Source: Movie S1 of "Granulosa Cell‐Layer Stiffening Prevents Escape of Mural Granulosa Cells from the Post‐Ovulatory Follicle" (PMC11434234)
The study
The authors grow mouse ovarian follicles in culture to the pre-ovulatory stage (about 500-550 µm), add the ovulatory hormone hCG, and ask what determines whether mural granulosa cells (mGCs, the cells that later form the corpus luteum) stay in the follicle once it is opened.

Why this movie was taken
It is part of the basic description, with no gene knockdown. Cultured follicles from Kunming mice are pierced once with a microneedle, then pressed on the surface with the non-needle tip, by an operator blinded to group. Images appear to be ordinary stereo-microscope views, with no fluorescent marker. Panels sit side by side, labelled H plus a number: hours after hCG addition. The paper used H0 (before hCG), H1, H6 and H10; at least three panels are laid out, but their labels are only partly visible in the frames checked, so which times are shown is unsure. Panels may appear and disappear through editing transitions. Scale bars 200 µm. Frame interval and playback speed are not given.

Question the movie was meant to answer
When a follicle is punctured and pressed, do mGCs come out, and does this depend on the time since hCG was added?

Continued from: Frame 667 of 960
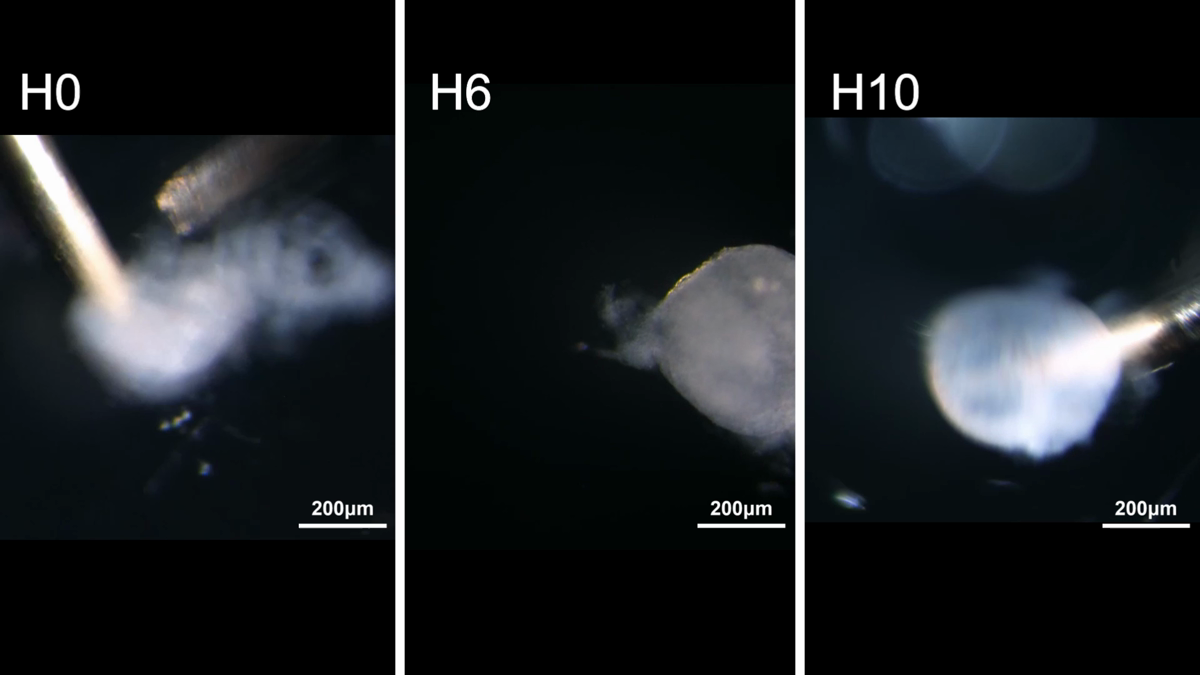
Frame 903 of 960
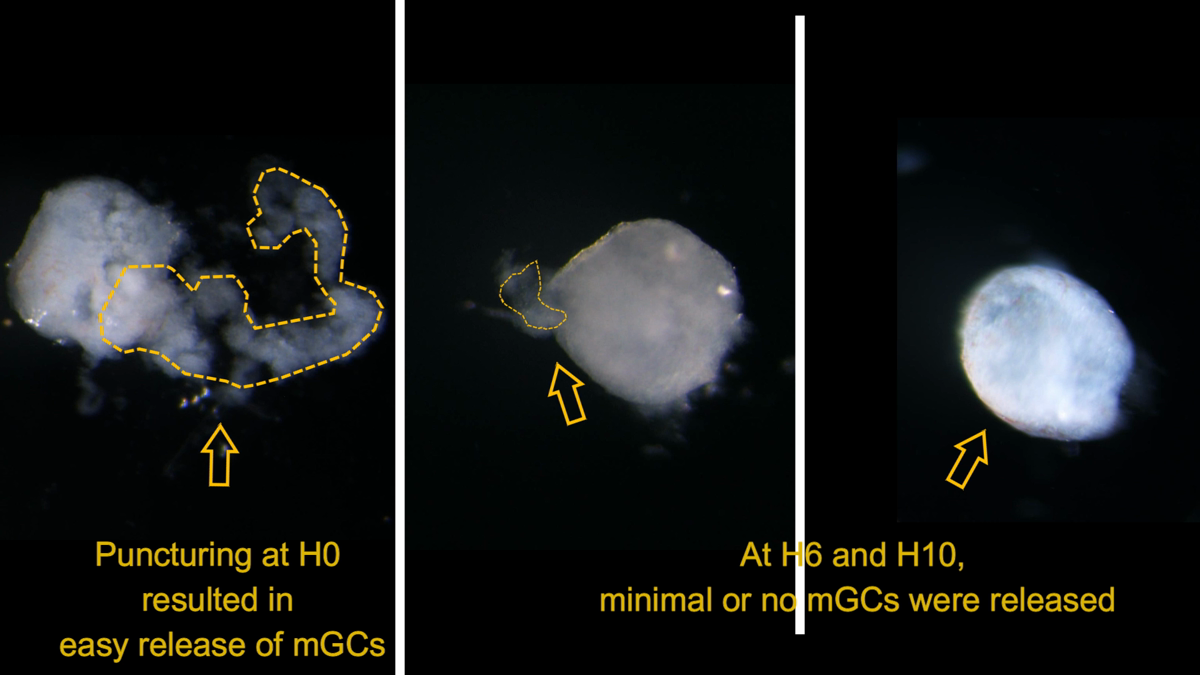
With the needles removed, the follicles show the end state of the test: the H0 follicle has shed a long arc of mGC clumps, the H6 follicle has a small clump at its margin, and the H10 follicle has only faint wisps outside. As the tools are worked free, the H0 sheet opens into a curved chain of lobes that stays joined, so many expelled cells still cohere. The H0 body is lumpy but dense, about 400 µm across and similar in size to H10, so release was large but far from complete.

At H6 a few ragged flecks also line the edge that had faced the needle, probably a little more leaked or outer tissue. When the H10 needle is pulled off, a small shred of tissue floats free near the follicle and a faint haze stays on the edge it left. No bulk outflow follows, so the needle alone was not holding the lining in, although the hole was hardly pressed again after it came out and may have sealed.

The authors mark easy release at H0 and minimal or none later. The follicles then stay essentially still under the labels. The pattern fits hCG strengthening mGC attachment within hours, probably to each other or to matrix, but the movie cannot identify the molecules, and one follicle per time is shown.

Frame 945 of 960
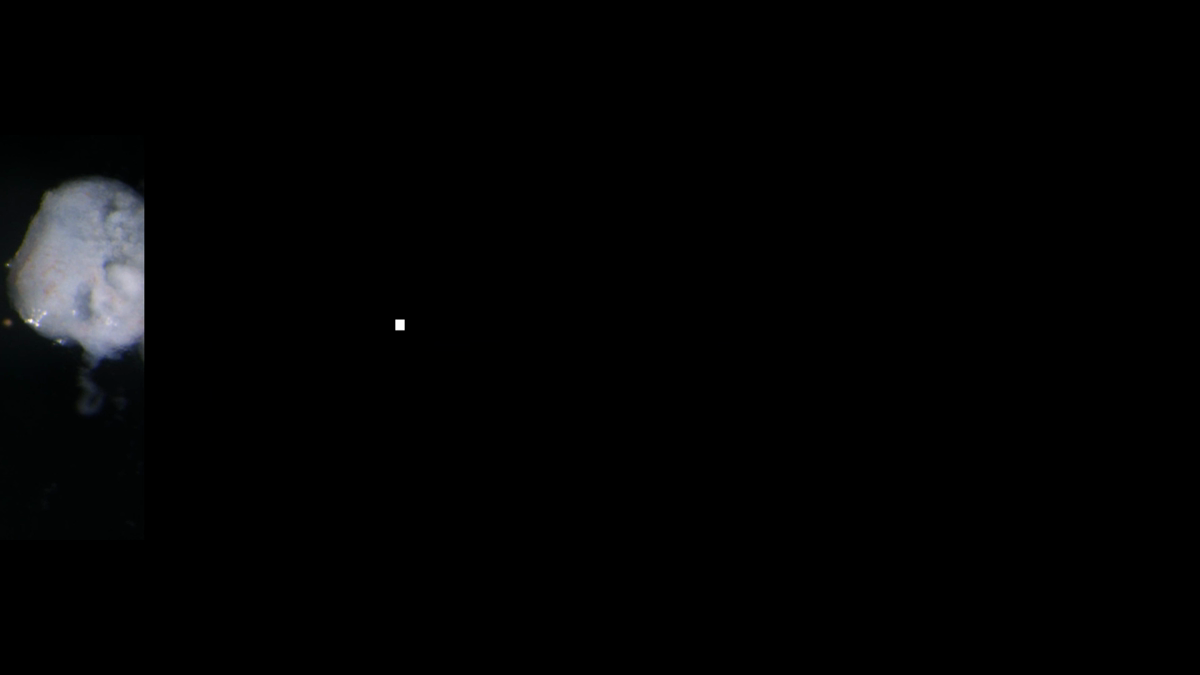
The follicles undergo no further test here; the panels are simply wiped away at the end of the movie, so their disappearance is not tissue loss. Before they go, the H0 mGC mass stays spread beside its follicle as joined lobes, the H6 follicle keeps only its small marginal clump and edge flecks, and the visible part of the H10 follicle stays smooth, with no new mass outside.

With the outlines gone, the pits and lobes on the H0 body are easier to see, but the tissue itself does not change. The pits may be places where mGCs tore away, or just surface folds; either way, the body is still dense, so release was substantial but probably incomplete.

The movie therefore ends on the same contrast: mGCs come out readily before hCG and hardly at all 6 to 10 hours after it. Whether stronger adhesion, added matrix or a blocked hole holds them in cannot be decided from these views.

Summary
In the pre-ovulatory follicle, layers of mGCs line a wall of basement membrane and theca around a fluid-filled antrum. At ovulation the oocyte complex must leave while mGCs stay to form luteal cells. Here a puncture and hand pressing test that retention before hCG (H0) and 6 and 10 hours after it.

All three follicles hold their contents at baseline (frames 53-173). The H0 follicle gives only wisps under its first presses, then sheds a cloudy tuft once its needle is pulled out and reset (by 229), a lobed mass by 263 and one about a third larger by 561. The H6 follicle leaks a small clump, which the authors mark as released mGCs, where the pressing tool had drawn its wall into a cone; later a few flecks line its edge. The H10 follicle flattens, creases and rounds up repeatedly, with two small tufts beside its needle from about frame 300. With tools removed (frame 903), this contrast remains. hCG probably strengthens mGC attachment to each other or to matrix over hours, though the movie shows no molecules. Frame interval is not given, so durations are unknown.

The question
Yes: mGCs come out readily before hCG and only slightly at 6 and 10 hours. The movie answers this partly. The contrast is clear in these follicles: release at H0 in frames 229, 263 and 561, the small H6 clump in 469 and 613, near-complete H10 retention in 589 and 633, and the end state in 903. The paper's companion movie of punctured whole ovaries shows the same order, with few cells leaving at H6 and H10. This movie alone does not establish timing or cause. H1 is absent, each time has one follicle, and force and hole size are not measured. The needle was pulled out and reset during H0 pressing, but stayed in the H10 wall until pressing was nearly over, so a partly plugged hole could add to the difference. At H6 it was briefly withdrawn under load without a mass escaping there, which argues for real retention. Without a marker, cell identity rests largely on the authors' labels, and the H10 tufts are not labelled.

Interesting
First, expelled H0 mGCs leave as joined lobes and open into a chain without scattering (263-903). Attachment to the remaining lining or wall may fail before cell–cell contacts, although sticky matrix could also bind the clumps. In the paper's companion movies, vinculin knockdown lets mGCs pour out as a cohesive cord, which fits loss of anchorage with cohesion kept, while shaken H0 mGC layers fragment more than H6 and H10 layers, so hCG may strengthen cohesion too. I am moderately sure of the cohesion, less of its cause. Cadherin, integrin and matrix staining, or calcium removal and enzyme digestion, could test it.

Second, the H0 body also rounds up after deep early presses (203-211), so wall elasticity and mGC retention may be separate properties. I am moderately sure, because tools hide much of it. Measured indentation with counts of released cells, with and without theca, could separate them.

Third, tissue appears at places tools have disturbed: at the reset needle in H0 (219-223), at the drawn-out cone in H6 (223-237), and around the needle in H10 (297-303). The amount released may therefore reflect how the hole was opened as well as adhesion. I am fairly sure of the sites, less of how much they matter. A fixed-size hole with the needle removed before a measured press, plus dye leakage, would test it.

